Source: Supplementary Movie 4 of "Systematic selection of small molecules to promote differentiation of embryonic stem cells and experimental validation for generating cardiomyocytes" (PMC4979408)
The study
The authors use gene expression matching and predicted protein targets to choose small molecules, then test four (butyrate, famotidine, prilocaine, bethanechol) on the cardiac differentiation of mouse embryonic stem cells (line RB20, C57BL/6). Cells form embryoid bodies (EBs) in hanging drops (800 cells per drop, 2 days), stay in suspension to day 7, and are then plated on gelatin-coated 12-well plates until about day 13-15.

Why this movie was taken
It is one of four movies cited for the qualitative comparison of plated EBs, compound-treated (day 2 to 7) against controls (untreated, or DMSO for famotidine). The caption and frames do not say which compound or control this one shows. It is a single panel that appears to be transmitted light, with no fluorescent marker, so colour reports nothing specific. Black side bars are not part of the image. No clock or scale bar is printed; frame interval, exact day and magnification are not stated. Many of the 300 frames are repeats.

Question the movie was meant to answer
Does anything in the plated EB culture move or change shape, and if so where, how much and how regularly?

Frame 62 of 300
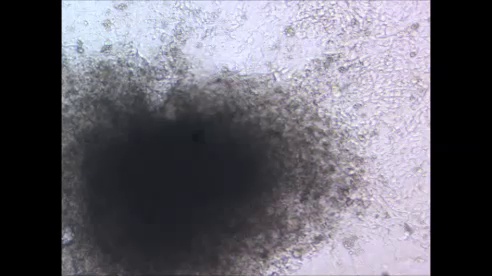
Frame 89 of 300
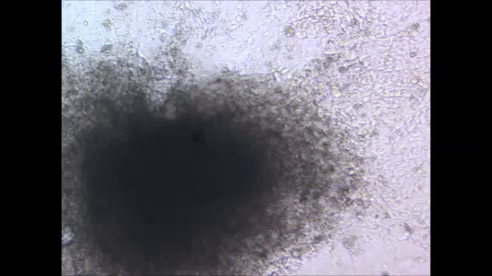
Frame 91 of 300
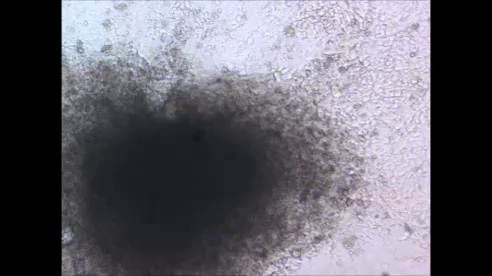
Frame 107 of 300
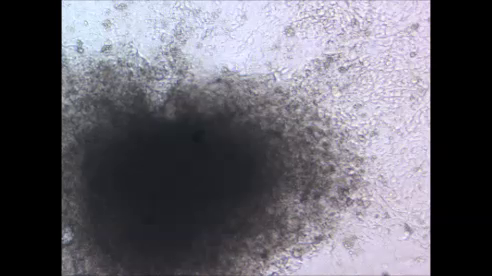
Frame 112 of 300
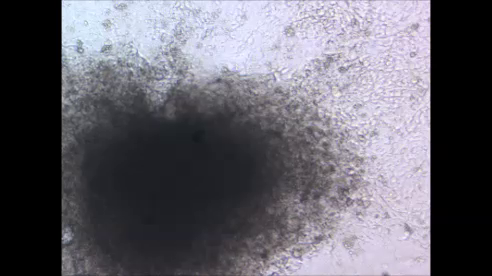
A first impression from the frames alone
Flank rhythm looks steadier than the patch beats that precede it, suggesting its own pacemaker. From the noted beat times, flank intervals between frames 58 and 249 are 31, 32, 31, 34, 32 and 31. The intervals between the patch beats that precede them are 32, 31, 29, 36, 32 and 29. When the patch runs early (29), the flank holds near 31 with a delay of 9 frames; when the patch interval lengthens to 36, the flank changes only to 34. A passive follower with a fixed delay should copy the patch variation. Inference: the flank may be a weakly entrained oscillator. The rival reading is recovery-dependent conduction: the patch beats arriving 22 frames after the last flank beat have the longest delays (9), and those arriving 25 to 27 frames after have delays of 6 to 7. Both models predict this correlation, and image spacing of about two frames could produce much of it.

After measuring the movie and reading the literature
The flank's steadier rhythm is not established
One side of a beating stem-cell ball contracts about once for every two beats of a patch on the other side, but the impression that it keeps steadier time disappears when all nine of its beats are counted, so it does not show that the flank has its own pacemaker.

What cannot be tested comes first: there is no stimulus, no voltage record and no clock, so the source of the flank's rhythm can only be inferred, from nine flank beats in one embryoid body.

Two territories contract. A patch at the upper left beats 18 times, about every 16 frames; an arc on the opposite side beats nine times, about every 32. The distant sheet stays still, so this 2:1 relation is real.

The claim is that the flank keeps steadier time than the patch beats before it. The listed intervals reproduce and differ in spread at p = 0.017, but they are six of eight intervals, and the omitted ones are 41 and about 27. With the last beat included, fitted spreads are equal, 1.75 and 1.74 frames. The contrast of 29 and 36 rests on one weak beat straddled by two images; centring it raises p to 0.33. Timing the arc from its first verified movement gives p = 0.57. Selection, one ambiguous beat and one image per 2.25 frames therefore account for the impression, though sampling alone would do so in only 2-27% of simulations.

This does not prove a passive follower. First-motion lags are two or three images in eight of nine beats and four in the other, which excludes a strictly constant delay but fits one varying by half a frame to a frame. Interval correlation is 0.91 but drops to 0.52, p = 0.24, without one long pair. In beats 2-8 delay shortens with recovery (Spearman -0.86), as recovery-dependent conduction predicts; the ninth beat breaks the relation.

Uncoupled rhythms are unlikely: the flank's phase is too constant (p about 0.0015). Eight of eight responding intervals followed recoveries of 22 frames or more, and nine of nine silent ones 18 or less; a 2:1 rhythm partly builds this in. I favour conduction with every second beat blocked, about 55%, and leave an entrained flank pacemaker at about 25%.

One unlisted feature is seen but unexplained. The right wing moves first in four of nine beats and the bottom first in two, 249 and 276, with three unresolved. A second focus or a changed entry route would both fit.

None of three other movies shows such a pair. The source paper analyses no beat timing (figures). N:M locking with delay is known, nearest in PMC12900431.

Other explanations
1) Weakly entrained flank pacemaker, about 25%. For: lower flank sd in the chosen window; beat 276 comes early (about 28 frames, delay 5.2) and starts at the other end. Against: equal sds over 58-276; the flank stretched to 41 with the patch. Not excluded; the phase test rejects only uncoupled trains.
2) Recovery-dependent delay, a form of the best explanation and counted inside its 55%. For: in beats 2-8, delay falls with recovery (Spearman -0.86, p = 0.014; Pearson -0.72, p = 0.067; a noisy follower gives r of -0.71 or lower in about 5% of runs). Against: adding beat 276 gives -0.36, p = 0.39; recoveries 22.5 and 22.8 have delays 7.7 and 5.2. Beat 276 entered from the other end, so it may not be a fair test.
3) Two uncoupled oscillators near 2:1, about 5%: phase test p about 0.0015.
4) Mechanical pull of the patch on the arc, about 5%: alternate patch beats of full amplitude give no arc motion, which speaks against it.
5) Other or undecided, about 10%. Compression making the beats is excluded: the far sheet is flat apart from keyframes.

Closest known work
Nearest opened: PMC12900431 (passages). Same: N:M locking including 2:1, and a conduction delay to a second focus. Differs: iPSC spheroids under imposed optogenetic stimuli and patient ECG models.
PMC3123623 (passages). Same: two cardiomyocyte networks joined by fibroblasts, delay and interval fluctuation compared. Differs: designed chip, electrical recording; no 2:1 pair in the passages read.
PMC8178324 (passages). Same: interval variability from video. Differs: single cells against clusters. It lists Igelmund 1999, on action potential propagation failures in ES-derived cardiomyocytes, the closest by title; not opened and not found by search.
PMC4710702 (passages): regional calcium synchrony in iPS-CM clusters.
Left as new: only this EB's 2:1 pair and its direction change, one record, cause unknown.

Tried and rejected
My earlier statement that all nine earliest-arc lags are 2-3 images: withdrawn, the movement at 150 failed the template test. My earlier statement that recovery does not relate to delay: narrowed, it does in beats 2-8. Sub-frame onset fits use a shared beat shape and amplitude prior; weak beats are model-dependent. Simulated constant-delay followers give a flank sd at or below 1.25, when patch sd reads 2.2-3.0, in 2-27% of runs: sampling alone is an uncommon but possible cause. Seconds and micrometres not used: no clock or scale. Controls: the region signals recover every beat visible in the frames; the far sheet is flat apart from keyframes.

